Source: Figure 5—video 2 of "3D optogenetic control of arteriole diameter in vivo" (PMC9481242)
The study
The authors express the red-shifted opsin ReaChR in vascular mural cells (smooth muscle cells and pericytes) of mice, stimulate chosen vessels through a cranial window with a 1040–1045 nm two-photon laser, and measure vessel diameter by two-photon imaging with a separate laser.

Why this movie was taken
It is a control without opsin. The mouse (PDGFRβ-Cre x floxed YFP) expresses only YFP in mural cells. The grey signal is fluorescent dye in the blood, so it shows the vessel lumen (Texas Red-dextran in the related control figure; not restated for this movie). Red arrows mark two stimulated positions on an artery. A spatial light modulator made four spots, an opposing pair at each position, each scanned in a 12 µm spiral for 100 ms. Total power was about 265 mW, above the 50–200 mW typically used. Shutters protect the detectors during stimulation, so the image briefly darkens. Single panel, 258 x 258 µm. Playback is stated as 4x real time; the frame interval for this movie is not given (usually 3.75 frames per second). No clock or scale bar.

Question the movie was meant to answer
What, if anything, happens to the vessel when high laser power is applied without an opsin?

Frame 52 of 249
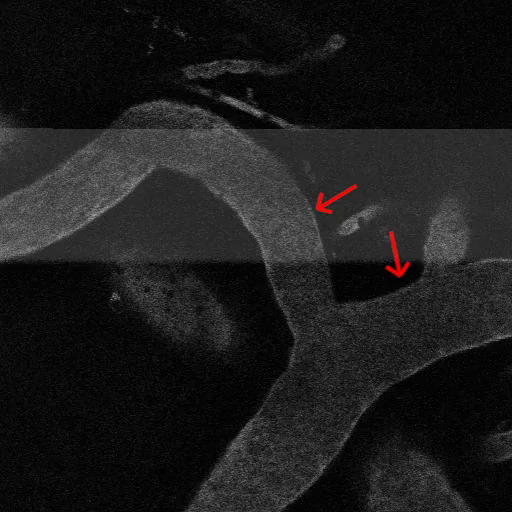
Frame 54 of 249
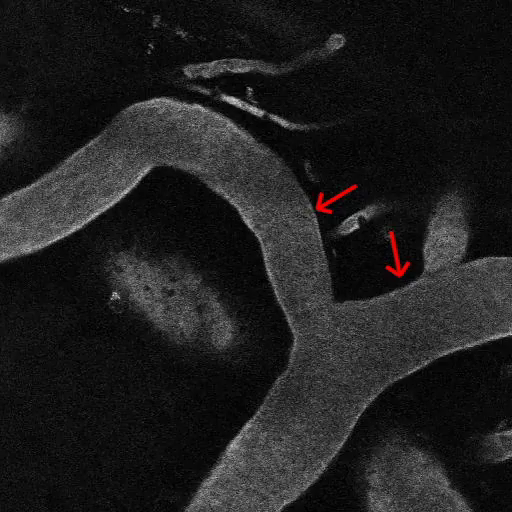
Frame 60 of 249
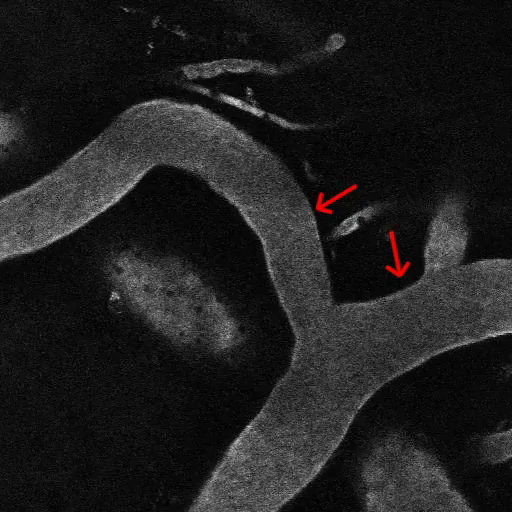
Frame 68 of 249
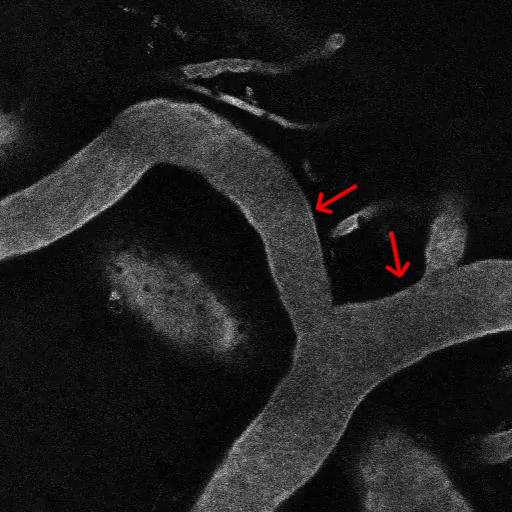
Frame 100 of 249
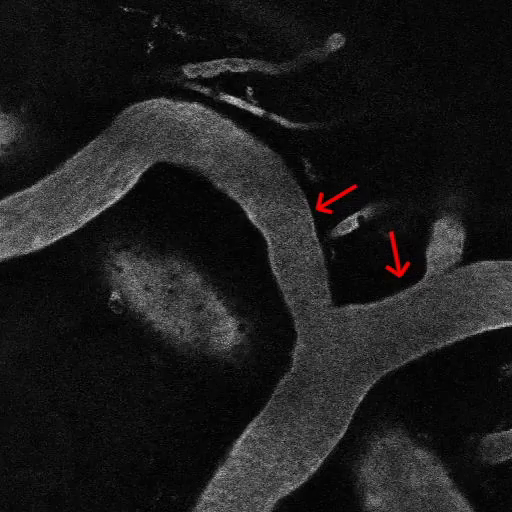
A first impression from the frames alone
The contraction spreads unequally: strong into the trunk, weak along the far limb. Seen: the notes measure 11-13% narrowing in the trunk and about 10% at the bend, but only 3-5% in the far limb, and none of these sites was targeted. Narrowing at frame 60 is already present in the trunk, with no obvious travelling front at this sampling. Established: gap junctions carry membrane-potential changes along artery walls. Inference: the trunk may narrow more because it receives signals from both targeted limbs where they meet, or because coupling or starting tone differs. A pressure drop could add passive narrowing on the downstream side, and flow direction is unknown here.

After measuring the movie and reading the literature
Laser-triggered artery narrowing spreads unequally between branches
In one recording, after one over-strong laser pulse hit two branches of a mouse brain artery that carried no light-sensitive protein, the untargeted trunk narrowed by about 11-16% while the far part of one branch, at a similar distance from the nearest target, narrowed by only about 4-5%.

This rests on one pulse at one junction, and the decisive tests (one limb at a time, voltage or calcium, flow) cannot be run on these files. The unequal narrowing is seen; its cause is untested.

A brain artery splits into two limbs, each given an over-strong laser pulse in a mouse without opsin. At frames 75-100 the untargeted trunk had narrowed 11-16%, the bend 7-8% and the far limb about 4%, against a pre-pulse scatter of 0.3-0.5%. The first reader's numbers hold, except that the bend was overestimated. At equal distance from the nearest target the contrast remains: 11.0% against 4.2% at 100-120 um, and 15.1% against 5.1% at 120-140 um. Frame resampling gives a 6.8-point difference.

Artefacts do not explain it. Image shift was at most half a pixel. Out-of-focus veins and a side stub changed apparent size, so tissue did move, but wall sharpness was unchanged and three thresholds agreed. At about 200 mW the same site stayed flat.

The spread was fast. In the first clean frames narrowing faded along the trunk and was barely present in the far limb; lags were one to two acquired frames. That suits a signal conducted in the wall. However, the order was irregular: the second limb just beyond its target started later than the nearby trunk.

The first reader proposed two signals meeting in the trunk. That may contribute, but narrowing rises again at the trunk's far end, by width and by area, whereas summation with decay predicts a steady fall. Unequal wall responsiveness or unequal injury fits better, without proof. Passive narrowing is unlikely if the trunk is the parent, as its calibre suggests; flow direction could not be read.

Against a general rule: in video 3 the injured branch narrowed up to 33% at its target and 10-13% about 40 um away on both sides, while the adjoining large vessel narrowed only about 1.3%, even at its own target. A strongly responding trunk was therefore seen at 1 of 2 damaged control sites. The paper's figure supplement shows another control artery with no constriction even at 330 mW.

The source paper reports widespread constriction here but measures no segments; its spread plots are from other recordings. Conducted constriction over hundreds of micrometres is known in other arteries. What remains new is a small, real detail of a reported side effect.

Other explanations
1. Two signals summing at the junction (first reader). For: the trunk start lies 60-80 um from both targets. Against: summation with decay does not predict the stronger trunk end. About 20% as main cause; untested.
2. Unequal laser dose or injury, second target stronger and in line with the trunk. For: second limb -17% vs first -14%. Against: does not explain the trunk end. About 15%; per-spot power was not calibrated.
3. Passive narrowing from pressure fall. Calibres (trunk about 46, limbs about 43 and 33 um) fit the trunk as parent, so pressure would fall in the limbs instead. Flow direction could not be established. About 8%.
4. Focus shift or tissue movement. For: out-of-focus vein area 8005 to 9057 px, side stub 2525 to 1694 px; trunk's left wall moved 3-5 um and right wall about 2 um, so displacement accompanies narrowing. Against: both walls move inward, wall sharpness unchanged, thresholds agree. About 5% as main cause; it may bias single values.
5. Spreading depolarisation (established speed of a few mm per minute): too slow for a lag of one to two frames over 100 um or more. About 2%.

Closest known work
Nearest: PMC9481242 (source, opened by passages) already reports the widespread constriction of this movie; only its segment-by-segment inequality is left as new.
PMC6169741 (opened by passages): KCl-evoked Ca signals and constriction spread along rat mesenteric arteries, decaying unless K channels are blocked, when Ca action potentials cross an arcade at about 2.6 mm/s. Same: constriction conducted through smooth-muscle coupling. Differs: isolated artery, chemical stimulus; no unequal branches in the passages read.
PMC7431600 (opened by passages): conducted constriction in mouse afferent arterioles, length constants 363-455 um in wild type. Same: upstream spread over hundreds of um. Differs: kidney, electrical stimulus, one unbranched path.
PMC11406265 (opened by passages): two-photon capillary injury narrows upstream transition vessels within 10 min and for weeks. Same: laser injury, upstream narrowing. Differs: capillaries, time scale.
Reports of femtosecond-laser arterial contraction without opsin are recalled from memory only; searches 21, 23, 35 did not return them.

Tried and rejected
Flow direction from raster skew of the dye texture: confounded by streak orientation; not relied on. Wave speed: lag too close to the frame interval and order irregular. Video 1 profiles: noisy with baseline jumps; rejected. First widths of video 3's large vessel failed because the sampling line was off-centre; redone over most of its length in a check. The trunk-end rise was suspected to be an edge artefact; an area measure and three thresholds kept it. Video 4 trunk-end widths drift up about 1.7% late in the movie, so small late differences there are not trusted. Flash-frame widenings and spikes beside the side stub ignored.

